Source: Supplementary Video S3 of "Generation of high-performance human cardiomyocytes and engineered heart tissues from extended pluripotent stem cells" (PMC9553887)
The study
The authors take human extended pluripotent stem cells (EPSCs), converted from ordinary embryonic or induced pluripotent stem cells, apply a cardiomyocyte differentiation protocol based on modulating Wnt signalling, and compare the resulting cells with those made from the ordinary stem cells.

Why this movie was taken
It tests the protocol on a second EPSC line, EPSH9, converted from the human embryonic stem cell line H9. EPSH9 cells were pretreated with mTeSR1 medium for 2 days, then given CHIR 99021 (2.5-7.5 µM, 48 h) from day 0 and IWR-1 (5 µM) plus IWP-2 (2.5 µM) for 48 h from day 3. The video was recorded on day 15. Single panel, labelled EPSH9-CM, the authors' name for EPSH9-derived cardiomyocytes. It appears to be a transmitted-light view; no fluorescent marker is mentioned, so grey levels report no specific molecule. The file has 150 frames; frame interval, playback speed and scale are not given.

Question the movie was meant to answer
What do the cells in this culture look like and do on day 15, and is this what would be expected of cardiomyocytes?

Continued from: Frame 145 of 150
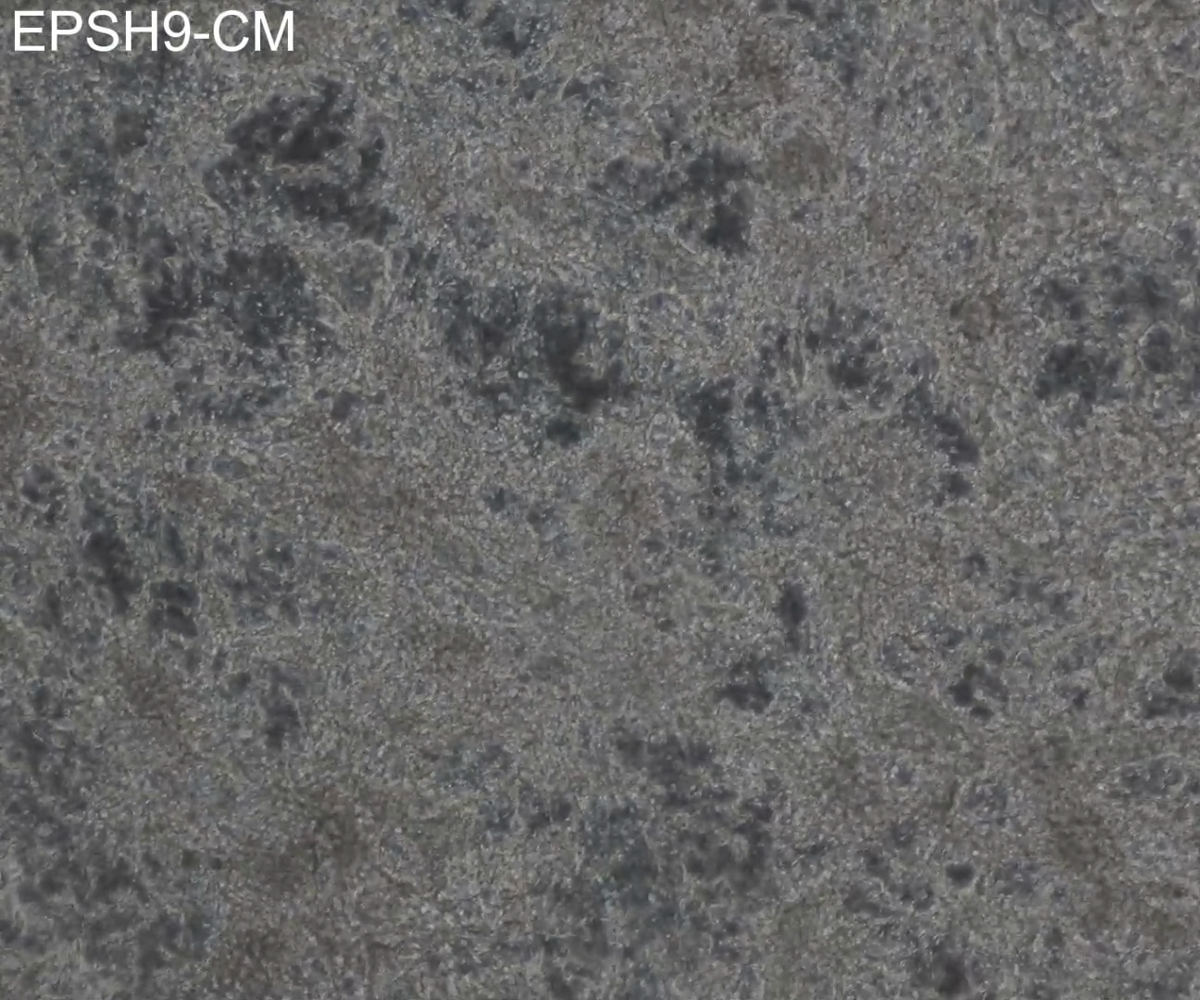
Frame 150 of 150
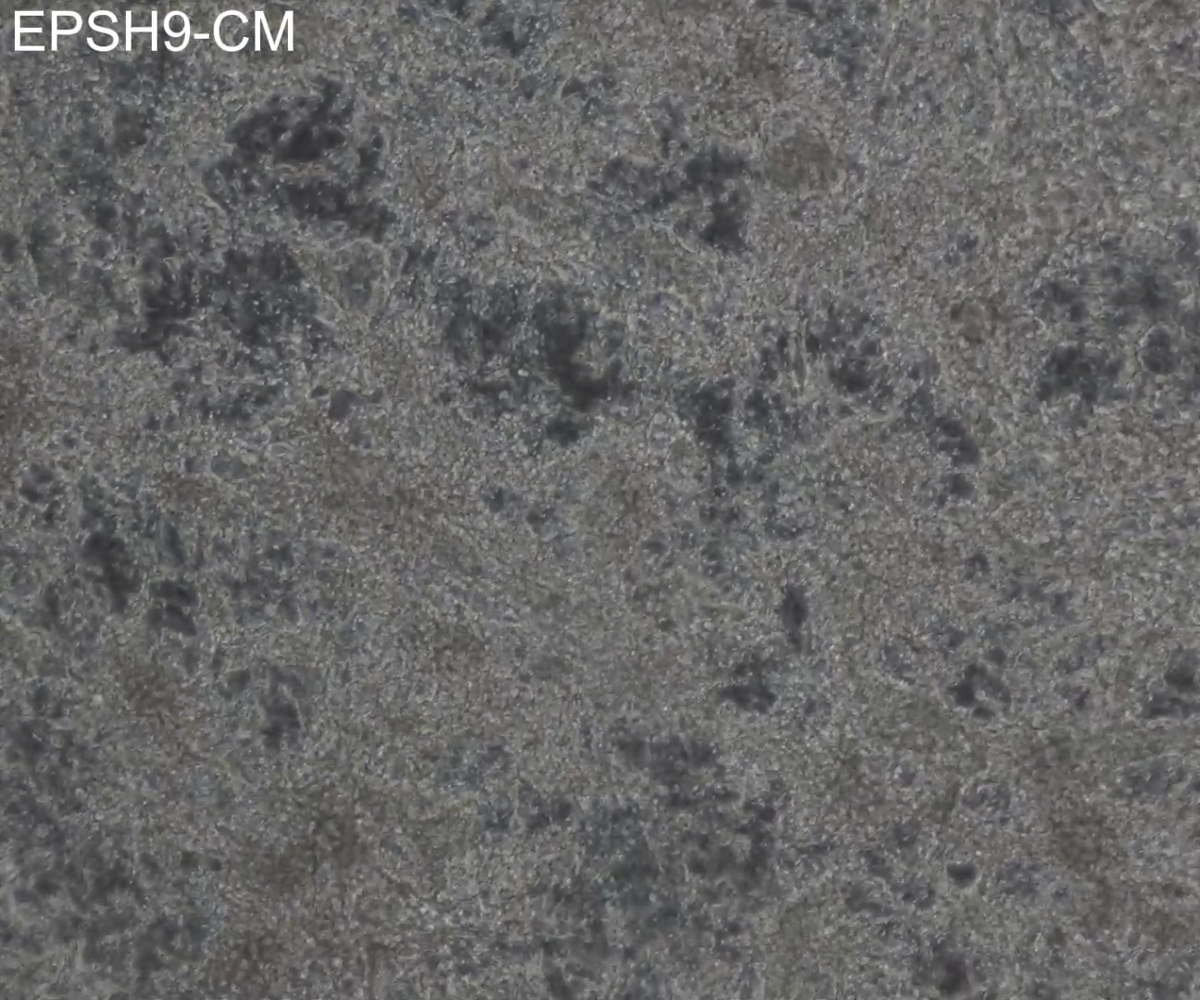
The lower right tissue is probably beginning a seventh contraction as the movie ends, about where the roughly 23-frame rhythm puts it. The brownish patch grows a little denser and extends upward, and the elongated clump and its lower neighbour slip right. The clump near the lower edge also moves right, as in earlier onsets. The dark spots have not yet closed into a full mass, so shortening is at most in its early phase, as if a new calcium transient had just begun to engage the sarcomeres.

In the upper centre, the dark clump opens further and the pale streaks and round brownish features stay clear, so this tissue is still relaxed while the lower right restarts. The large upper left clumps drift left, also still lengthening. That repeats the phase difference of earlier cycles; delayed excitation and passive mechanics remain unresolved.

The movie therefore supports spontaneous, nearly regular beating of EPSH9-derived cells that crosses the visible layer in sequence, as expected of cardiomyocytes, but not the purity of the culture or how excitation spreads.

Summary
The day-15 EPSH9 culture is a crowded, continuous layer that beats across the whole visible field, with each contraction sweeping from the lower right to the upper left. The movie opens during the relaxation of an earlier beat (frames 1 to 7). The lower right then shortened around frames 15, 36, 57, 82, 106 and 128, and was probably starting a seventh contraction at frame 150. Onsets were 20 to 24 frames apart, about 23 on average. Each time, the loose dark spots closed into one mass, outlying clumps were drawn in, and release followed (near frames 18, 39, 62, 85, 110 and 133).

As the lower right released, the upper centre drew together, then the left side, and the far upper left last, about 11 frames, or half a beat, after the lower right corner began. The order was the same in all six beats. In cardiomyocytes, pacemaker depolarisation triggers calcium release, gap junctions spread excitation, sarcomeres shorten, and calcium removal lets titin and matrix recoil; none of these was measured here.

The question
The layer looks dense and heterogeneous, without resolvable cell borders or visible striations, and it beats spontaneously and nearly regularly. That is what would be expected of cardiomyocytes. The movie answers clearly that rhythmic contraction is present: compare the relaxed lower right at frame 72 with shortening at frames 37, 58, 82 and 129, and with release at frames 64 and 112. Convergent, reversible movement with opposite ends of the field out of phase rules out stage drift, and the recurrence makes slow non-muscle contractility unlikely.

It answers cardiac identity only partly. Function strongly suggests it, but appearance and the label do not prove it. Purity, subtype, maturity, beat rate and any comparison with ordinary H9-derived cells remain unanswered.

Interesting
First, the travelling order (frames 15 to 24 and each later beat) is clear; its cause is not. Paced sheets of older human iPSC-derived cardiomyocytes conduct at about 0.2 m/s [PMC7511828], which would cross a millimetre in about five milliseconds. A sweep lasting half a beat would, at ordinary beat rates and field sizes, imply much slower spread through weakly coupled cells, several pacemaker groups in step, or elastic rebound of tissue stretched by its neighbour. In those sheets too, spontaneous contraction began at several sites although excitation ran one way. Calcium or voltage imaging at a known frame rate, with gap-junction block, would separate these.

Second, the large upper left clumps move about 0.3 to 0.6% of the field width per beat, with the larger excursion close to that of the small elongated clump, but in nearly opposite phase. They look still only if compared at the moments when the lower right moves. Whether they contract or are carried by contracting cells beneath is a guess. Troponin T and connexin 43 staining of the same field would test it.

Third, the cycle lengthened slightly, from onset intervals of 20 to 22 frames to about 24. Beat intervals vary in human stem cell-derived cardiomyocytes [PMC6773847], but six beats are too few to call a trend. A longer recording with a time scale would test it.

